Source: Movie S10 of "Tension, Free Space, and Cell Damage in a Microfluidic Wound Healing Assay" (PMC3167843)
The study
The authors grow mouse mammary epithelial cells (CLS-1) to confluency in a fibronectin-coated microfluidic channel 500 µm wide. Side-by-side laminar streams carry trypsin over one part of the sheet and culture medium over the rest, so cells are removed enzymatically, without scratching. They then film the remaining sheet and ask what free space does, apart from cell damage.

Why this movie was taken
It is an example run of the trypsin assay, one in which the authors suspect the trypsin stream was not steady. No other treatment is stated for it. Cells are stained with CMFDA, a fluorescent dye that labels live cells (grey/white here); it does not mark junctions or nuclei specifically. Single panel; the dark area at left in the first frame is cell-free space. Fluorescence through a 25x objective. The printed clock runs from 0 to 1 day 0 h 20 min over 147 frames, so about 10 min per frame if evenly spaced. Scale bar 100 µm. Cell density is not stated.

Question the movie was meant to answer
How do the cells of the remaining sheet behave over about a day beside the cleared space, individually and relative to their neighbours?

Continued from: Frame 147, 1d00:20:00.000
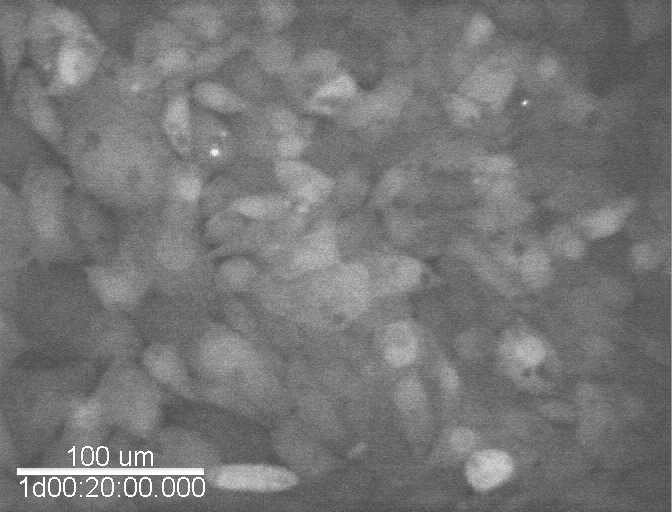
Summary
The epithelial sheet closes trypsin-cleared space by protrusion, crawling and spreading, with contacts that repeatedly loosen and recover. At 0:00 the border cells are rounded and the front is nearly straight; within 40 minutes some send processes into free space. Until about 4:10 advance is uneven, several protrusions retract, and a bright rounded border body resolves into two, by division or by overlapping cells parting. From 4:10 to 7:10 a leader advances about 50 µm and then pauses while followers fill in, forming a short multicellular finger. Closure comes from both sides: dim, thin cells from the cleared area, of uncertain origin, reach the border below the finger by about 7:40, and the leader's process meets another such cell by about 9:20. Bridging cells close most remaining pockets by 17:50 and the last clear one near 20:00. Internal gaps open from about 6:20 and again near 21:00, and most fill as neighbours spread. From 17:00 a round cell travels about 100 µm, at first over a thin dim cell. At 1d00:20 the layer is largely continuous, but cells still move past one another. Actin-driven protrusion, integrin adhesion and contractile pulling probably underlie this, though none is labelled. Sheet-wide dimming may be bleaching, focus or thinner cells.

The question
The movie answers this partly. Individually, border cells respond at different times: some lead persistently, others retract, pause or reorient (0:00-7:10). Relative to neighbours, they move mostly as loosely coupled individuals with one local leader-follower group (4:10-7:10), on top of a slow outward drift that fades with depth. Over the first 7 hours that drift is about 23 µm at the old border, 15 µm some 30 µm behind it, 3-7 µm at 60-90 µm, and none measurable beyond about 120 µm. Deeper cells mainly rearrange, open gaps and refill them (10:30, 17:50, 1d00:20). Free space is thus accompanied by outward migration without scratching, and unmasking free surface is enough to start MDCK sheets moving (PMC3591275). This movie alone cannot show that free space is the cause, because unsteady trypsin may have weakened adhesion. In the authors' other trypsin run the border stays fairly straight and rounded to nearly 3 hours, whereas their E-cadherin-blocked run scatters into separate cells much as here, which would fit weakened contacts, though density and other conditions may differ. CMFDA cannot reveal junctions, and focus changes limit comparison of cell paths.

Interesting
1. A large vacuolated cell rounds by 8:30, stays round until about 13:30 and then respreads without visible division. Reversible adhesion loss is likely, mitosis less so (fairly confident). Following chromatin with H2B-mCherry and adhesions with paxillin-GFP would test this, with and without trypsin.

2. Gaps open inside the sheet behind the leader (about 7:20-9:10) and far from it, then mostly refill. Tension exceeding weakened adhesion could explain them, but cell loss or focus could contribute (moderate to low confidence). E-cadherin imaging, traction microscopy and space cleared without trypsin would separate these.

3. A long free cell withdraws its upper end and becomes a star between about 9:20 and 9:50, just after the leader's process reaches it. Contact could trigger adhesion release, as in contact inhibition of locomotion, but the cell was already splitting and widening its lower end from about 8:20, and this is one event (low confidence). Tracking many contacts against matched contact-free cells, with Rac or Rho biosensors, would test it.

